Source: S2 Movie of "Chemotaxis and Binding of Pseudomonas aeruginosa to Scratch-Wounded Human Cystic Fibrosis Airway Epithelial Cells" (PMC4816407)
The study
The authors use live confocal imaging to examine how the bacterium Pseudomonas aeruginosa behaves around cultured human cystic fibrosis airway epithelial cells (CFBE41o- line, grown on coverglass) that have been scratched with a needle, and which bacterial and epithelial factors matter.

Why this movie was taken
Here the cells were scratch-wounded beforehand and returned to the incubator for one hour. Wild-type PAO1 bacteria expressing GFP (about 2 per epithelial cell) were added to the Ringer solution after recording began; no new wound is made in this movie. Single panel, overlay of DIC (grey), fura-2 (blue, retained by intact epithelial cells), propidium iodide (red, nuclei of dead epithelial cells) and GFP (green, bacteria). Islands of epithelial cells are surrounded by bare glass. 20x objective, focused about 2-5 µm above the cells; the methods give one image set every 20 s, for about 30 min. No clock or scale bar is printed.

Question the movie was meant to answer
Once bacteria are added, where are they found over time relative to intact cells, dead cells and bare glass, and does their distribution or movement change?

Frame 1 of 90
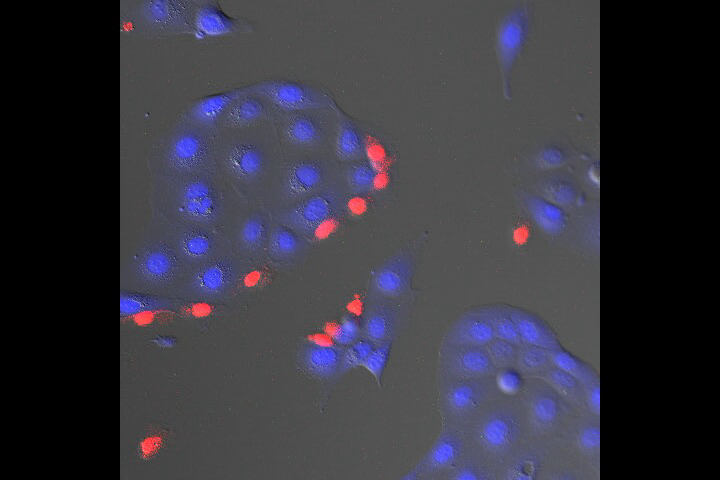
These are CFBE41o- cells, a cystic fibrosis airway line with defective CFTR, growing as flat islands whose members adhere to one another and to the glass. An intact cell traps fura-2 behind its plasma membrane, brightest here over the nucleus. A ruptured cell loses the dye and lets propidium iodide in to bind its nucleic acids, so the two labels separate living from dead.

The needle's damage is still in place an hour later. About seven dead cells line one margin of the large island, and three more line the facing margin of the small island, so the bare strip between them is probably the scratch track. Faint propidium iodide around several dead nuclei suggests that remnants of cell bodies remain attached. Their immediate neighbours retain fura-2, so lysis has stayed confined to single cells at the edge. A few corpses lie elsewhere: one alone on glass, one just off a separate group of living cells, and a faint one by another cell. The rest of the large island's margin and the whole visible edge of the dense neighbouring island have none, providing a built-in comparison between an edge alone and an edge with damage.

No GFP bacteria are evident yet. PAO1 swims with a polar flagellum, steers by chemotaxis and attaches using pili and other adhesins. The test is whether the bacteria spread evenly or favour intact cells, dead cells or glass.

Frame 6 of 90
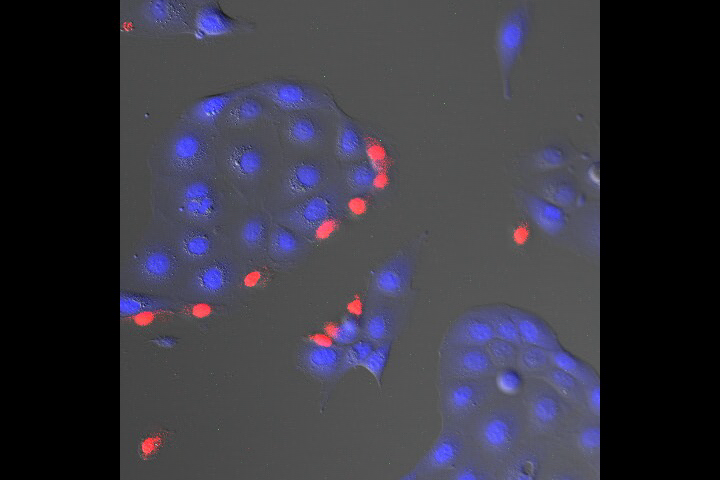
The epithelium holds a steady state over these roughly 100 s. The same cells along the scratch carry propidium iodide, and their neighbours keep their fura-2, so no further membranes have failed and the needle's damage looks complete rather than spreading. The island margins have not measurably advanced either, as expected if sheet migration takes hours.

Isolated faint specks appear in single frames, but none persists or gathers at a cell, so I cannot tell sparse swimming PAO1 from detector noise. Either the bacteria have not yet been added or too few have reached the focal plane.

This makes a useful baseline. Small solutes spilled at wounding, such as ATP and amino acids, would probably have diffused away within minutes, well before this recording. What should remain is the corpses themselves, with exposed DNA, membrane and cytoskeleton that may still leak slowly. Any later gathering at the dead cells would therefore point to a lasting cue or an adhesive surface rather than the initial burst of lysis.

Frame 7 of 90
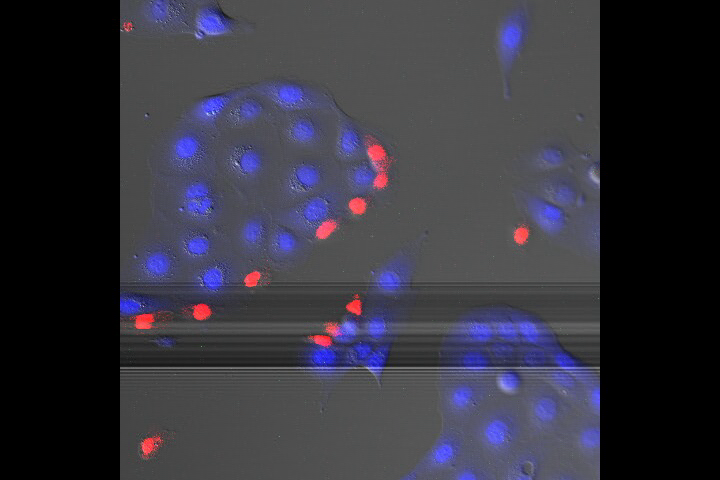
The epithelium itself does not change here, but this is probably the moment the bacteria go in. The dark and light bands affect only the scan lines recorded during a brief disturbance. Within them the transmitted light flickers and dead nuclei look slightly jagged, as expected if pipetting into the Ringer rippled the liquid surface and jolted the dish. The dimming is therefore optical and not a cell response.

The addition did no visible harm: the same cells hold fura-2, no new nucleus takes up propidium iodide, and the corpses along the scratch stay attached. That makes them firm enough to serve as a surface for bacteria.

A few faint GFP-like specks lie over glass, but they are too sparse to separate from noise, and none gathers at a cell. If PAO1 has just been added, mixing and swimming must still carry it to the focal plane, so this frame, about 120 s in, is a provisional time zero.

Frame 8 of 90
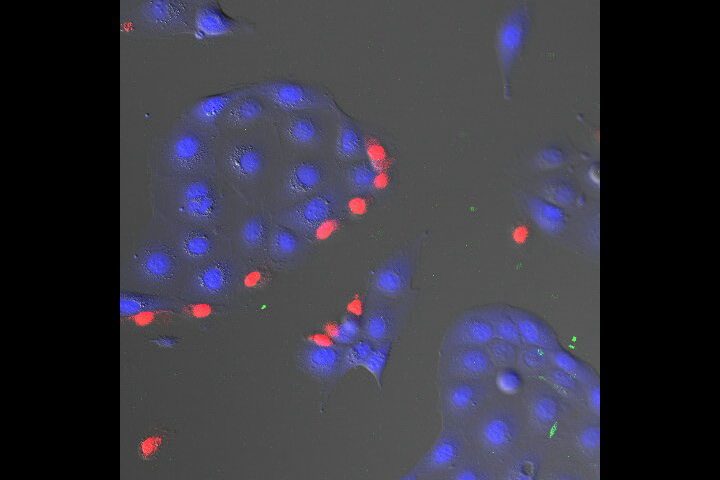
Wild-type PAO1 has now reached the layer just above the cells, which supports the previous frame as the approximate time of addition. Definite GFP signals appear over bare glass, beside the dense undamaged island and above its living cells. Some form streaks or paired fragments much longer than a rod of roughly 2 µm, probably because bacteria swam, or were carried by residual flow, while the laser scanned past. Fainter, diffuse patches are probably bacteria above or below the focal plane.

None sits on a dead cell, although one is over the glass close to the scratched margin. The signals are somewhat more numerous around the undamaged island, but with about ten bacteria this more likely reflects incomplete mixing than a preference. The bacteria thus start out scattered, with no sign of instant capture by the corpses. The epithelial cells keep their fura-2, so arrival alone has caused no visible membrane damage.

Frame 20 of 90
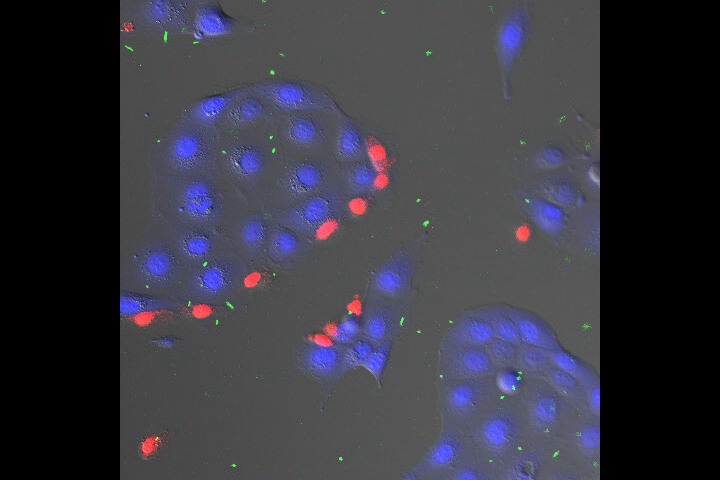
PAO1 is now populating the layer just above the epithelium, mostly spread out rather than gathered at the damage. The bacteria seen about 20 s after the disturbance were probably an early pulse carried by mixing, because the layer was nearly empty again for the next two minutes. Numbers then climbed to roughly forty by this frame, about 4 min after the presumed addition. Swimming bacteria are known to linger near surfaces, which, along with continued mixing, could explain the rise.

They lie over glass, living cells and undamaged islands alike, and most change position between images, as swimmers should. One does not. A rod arrived about 2 min ago at the edge of the second corpse from the far end of the large island's scratched margin, shifted about half a nuclear width onto the adjoining glass, and has stayed in every image since. It is probably attached, either to the glass or to faint remnants of that cell.

Several bacteria are near the dead cells at that end and one overlaps the corpse lying alone on glass, but most corpses have none and a similar handful surrounds a rounded, fura-2-retaining cell on the dense island. One held bacterium is too little to show chemotaxis or selective adhesion.

No additional cell has taken up propidium iodide.

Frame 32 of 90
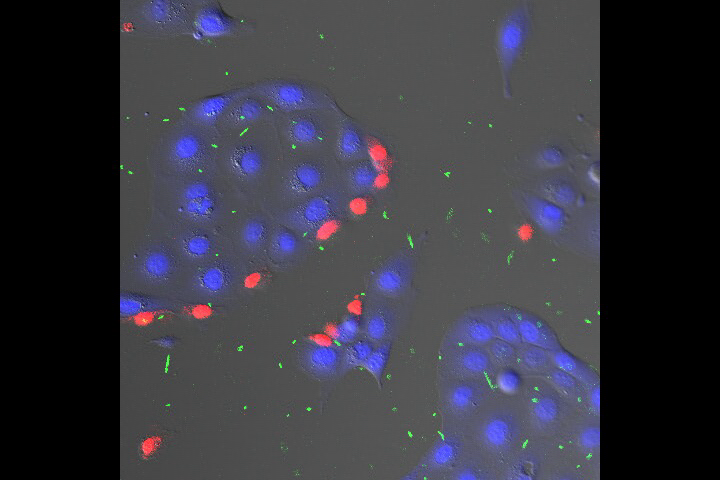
PAO1 reaches its peak in this interval and then thins out. Bacteria in the layer above the cells rose from roughly forty to about ninety within the first minute, stayed near eighty to ninety for about two more, and have since fallen to about sixty-five. The addition probably sent a dense patch through this layer that is now spreading into the bulk fluid. At the peak they are slightly denser over cells than over glass. Most positions keep changing, and several leave long or bent tracks, consistent with flagellar swimming during the scan.

Individual bacteria crossed nearly every corpse, as expected when swimmers are most abundant, and most overlaps were gone in the next image. The second corpse from the far end of the large island is the exception. The rod on the glass beside it stayed into the middle of this interval, and in the last minute another has held to its nucleus's edge, changing orientation without leaving. A bacterium anchored at one point would behave this way, so the corpse or its remnants probably gave it a foothold. No group builds up around it, so contact rather than a long-range cue explains it best.

About 8 min after presumed addition, living cells keep their fura-2, and no new nucleus takes up propidium iodide.

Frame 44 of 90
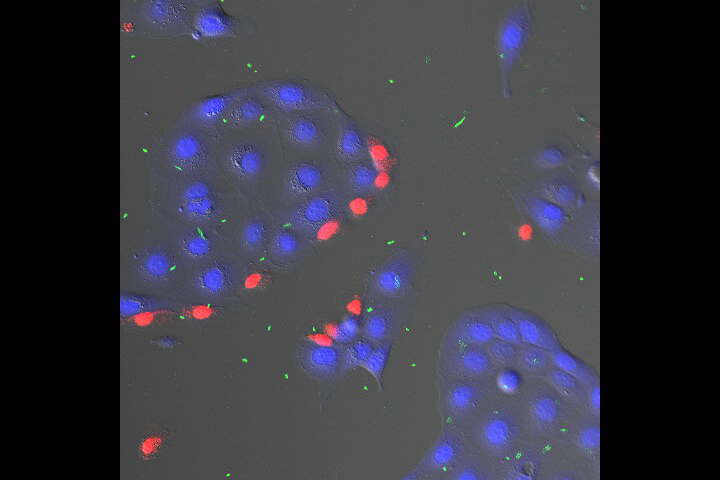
PAO1 remains mainly a roaming population about 12 min after presumed addition, but a few individuals have now stopped. Bacteria in the layer above the cells fell to about forty-five, mostly early in the interval, probably by spreading into the bulk fluid because far too few have attached to account for the loss.

The rod at the second corpse from the far end of the large island is still there, held at the same edge for about 5 min while its orientation swings. That fits tethering by one pole to exposed cell material. In P. aeruginosa, first attachment can be through the single polar flagellum and is often reversible (PMC6855561). Other corpses get only passing visits.

Dead cells are not the only place to stick. One rod has stayed on glass at the large island's undamaged edge since early in the interval, and another has lain in the bare scratch strip for over 2 min. Bare glass therefore also captures bacteria, and attachment alone does not mark damage.

The rounded, fura-2-retaining cell on the dense island repeatedly has bacteria nearby, but they disperse between visits. It probably projects into the swimming layer and gets in the way. Living cells still keep fura-2, with no new propidium iodide uptake.

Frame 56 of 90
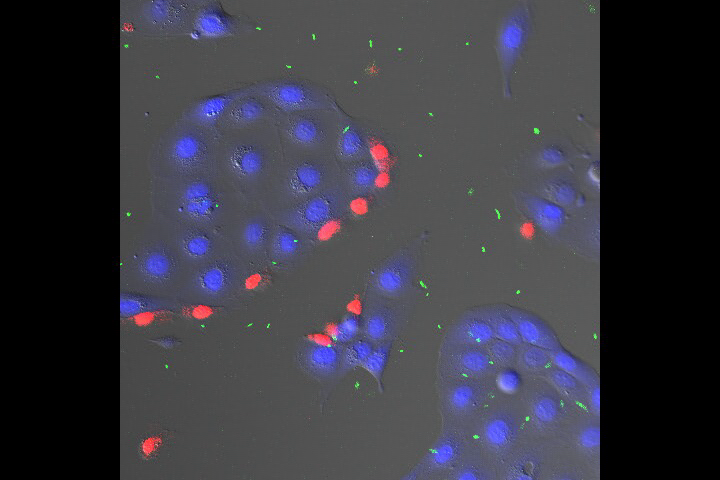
PAO1 is still exploring more than colonising about 16 min after its presumed addition. Roughly forty-five bacteria occupy the layer above the cells, most changing position over glass, living cells and undamaged islands. The rods on glass at the large island's undamaged edge and in the scratch strip have stayed put, and a further one has attached to glass beside the dense island.

The rod at the large island's second corpse left at the start of this interval, so its tethering was reversible. Retention now appears in the small island. For almost 2 min nearly every image has shown a bacterium in the cleft where two corpses meet living neighbours, switching between nearby spots. It is probably one or two bacteria held loosely among exposed remnants, although replacement is possible. The rounded cell on the dense island gets only brief visits, which weakens the case for attraction there.

A particle carrying both propidium iodide and GFP enters above the glass beside the large island. It is smaller than an epithelial nucleus, moves slowly and fades by this frame, probably by leaving focus. It is probably floating cell debris with bacteria attached, or a bacterial clump containing dead members, rather than a newly killed epithelial cell: every neighbouring cell keeps its fura-2. If debris, it would fit PAO1 binding exposed cell material.

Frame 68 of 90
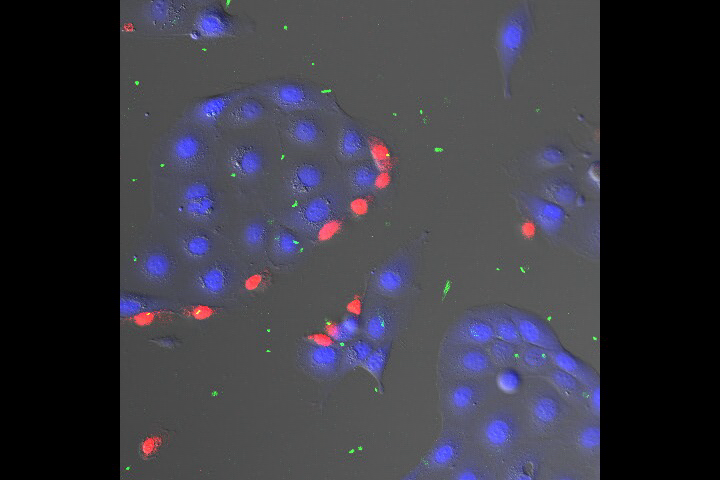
PAO1 still roams most of the field, but a growing minority is settling, about 20 min after presumed addition. Roughly one in six of the forty or so bacteria now holds its place for at least a minute, against about one in thirty near the peak. More of these lie on glass than at corpses, and a few lie over living cells, so surface attachment is general.

Dead cells still hold more than their share. The second corpse from the far end of the large island has had a bacterium on or beside it in almost every image for about 4 min. In the small island, a rod has lain at the lower corpse's border with a living neighbour throughout the last 3 min, and the middle corpse keeps gaining signals. Surroundings of dead nuclei cover about 7% of the field but hold about 14% of all bacteria and a quarter of those that stay put. These are repeated sightings of very few bacteria, so the preference is modest.

Exposed DNA, membrane or cytoskeleton could provide footholds; elsewhere P. aeruginosa binds necrotic epithelial cells (PMC5158079). No halo of swimmers surrounds any corpse, so recruitment from a distance is not evident. No new nucleus takes up propidium iodide. The mixed particle drifted away slowly and faded, consistent with floating debris.

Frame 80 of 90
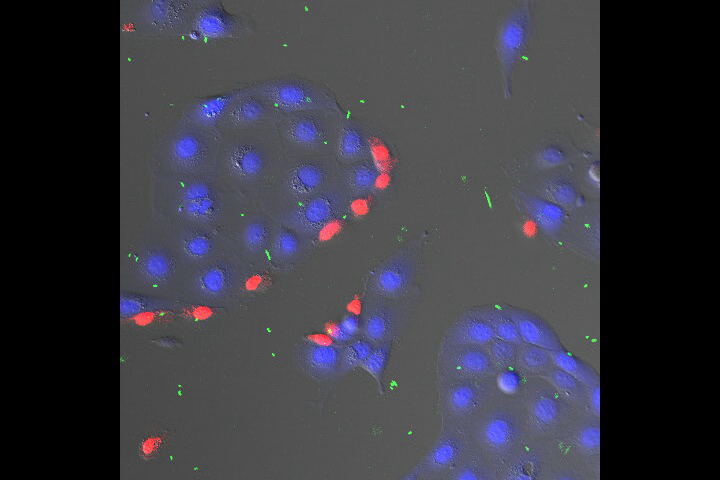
PAO1 has not built up on the damage about 24 min after presumed addition, yet single bacteria keep holding on at two places along it. Roughly fifty bacteria occupy the layer above the cells, most changing places over glass and living cells.

The second corpse from the far end of the large island has kept a bacterium throughout these 4 min: on the nucleus at first, then among the faint propidium iodide remnants beside it, then along its lower edge. The signal moves in short steps and is sometimes joined by another rod, as expected if bacteria pivot or creep over exposed cell material; exchange between visitors is also possible. In the small island, the middle corpse carries signal on or beside it almost throughout, including now. Its lower neighbour briefly held two rods, then lost them, and the rod at that corpse's border with a living cell detached early on.

The rods in the scratch strip and on glass beside the dense island remain fixed, so holding is not peculiar to corpses. Most corpses have none and no swimming halo forms. Local, reversible adhesion therefore explains the pattern better than an attractant, which after an hour is probably too dilute to recruit from a distance.

No living cell has lost fura-2 or taken up propidium iodide.

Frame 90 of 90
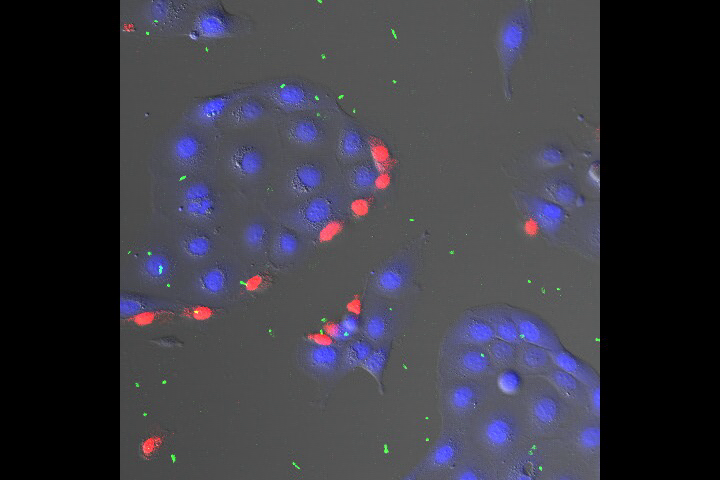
PAO1 ends the recording mostly roaming, about 28 min after presumed addition, with no crowd on the hour-old damage but with more individuals attached than at the start. Roughly 45 bacteria occupy the layer above the cells. About one in six now stays in place for a minute or more, mainly on glass and some over living cells. One rod has lain in the scratch strip for about 18 min and another beside the dense island for about 13 min.

The second corpse from the far end of the large island still holds a bacterium, on its nucleus or at its edge in nearly every image of this interval, sometimes two. A rod now also touches the next corpse along. The small island's middle corpse held its signal for about another 2 min and then lost it; bacteria are again beside it now, one over an adjoining living cell. This fits weak tethering to exposed cell material that can last minutes and then fail.

The spread over glass and cells is close to even, so any attractant left by the scratch has probably diffused away; fresh wounds would test that. Living cells keep fura-2 and no new nucleus takes up propidium iodide, so these bacteria caused no visible membrane rupture within the recording.

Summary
CFBE41o- islands contain living cells that trap fura-2 and, along an hour-old scratch, ruptured cells whose nuclei bind propidium iodide. PAO1 was probably added near frame 7 (about 2 min), and definite bacteria appeared in frame 8. Numbers just above the cells rose to roughly forty by frame 20, peaked near ninety at frames 23-29 (about 5-7 min after addition), fell to about sixty-five by frame 32, then settled near forty to sixty. Changing positions and streaks fit flagellar swimming over glass, living cells and corpses. A few bacteria attached from early on: beside one corpse at frames 14-28, at its edge at frames 29-44 and around it again from frame 57 to the end, and among the small island's corpses from frame 51. Others stuck to bare glass, one for 18 min. No new nucleus took up propidium iodide, so PAO1 caused no visible rupture of a nucleated epithelial cell in about 28 min. The epithelium looks static but changes slowly, as described below.

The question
PAO1 spread over bare glass, intact cells and undamaged islands throughout, with no crowd on the scratched margin. Frame 8 shows the scattered start, frame 23 the peak and frame 90 a similar scatter. Movement does change: bacteria that hold their place for a minute or more rise from about 3% near the peak to about 18% late on. Most lie on glass, so the change is general. The surroundings of corpses, about 7% of the field, hold roughly 10-14% of bacteria, a modest preference carried by one or two bacteria at two sites. Images 20 s apart cannot follow swimmers or exclude exchange between visitors. The authors' companion movies give the missing comparison. With a fresh scratch in the same preparation (S3 Movie), detected bacteria rise several-fold within about a minute and crowd onto dying cells. A mutant lacking the PctA, PctB and PctC chemoreceptors shows no such crowding (S10 Movie). Bacteria drawn from this preparation can therefore respond, so an hour of loss of attractant, or of healing, best explains the weak response here; this movie alone cannot separate them.

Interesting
First, the isolated corpse beside the group of living cells moves steadily, nearly the full width of its own nucleus, toward its nearest neighbour, and reaches that cell's margin (frames 1, 32, 68, 90). The neighbour barely moves. It may be pulling the corpse in through attached remnants, perhaps before engulfing it; epithelial cells are known to engulf dead cells carrying P. aeruginosa (PMC5158079). The movement is certain, the cause a guess. Membrane-labelled imaging for hours, with myosin or Rac inhibitors, would test it.

Second, several corpses at the large island's scratched margin shift outward by up to about a quarter of a nuclear width, and the living nuclei behind them by less, while the undamaged edge and the dense island barely move. Survivors may be starting to migrate and push corpses ahead. I am moderately sure. Nuclear tracking for hours, without bacteria and with migration inhibitors, would test it.

Third, a small spindle-shaped body on the glass beside the large island loses about three quarters of its fura-2 gradually, from about frame 25 to the end, without gaining propidium iodide. Most nuclei of the neighbouring island lose only 10-20%, so bleaching is unlikely to explain it, and the body stays sharp in transmitted light. It is probably an anucleate fragment that slowly leaked, invisible to a nucleic-acid dye. A membrane dye plus calcein, with and without PAO1, would test this.

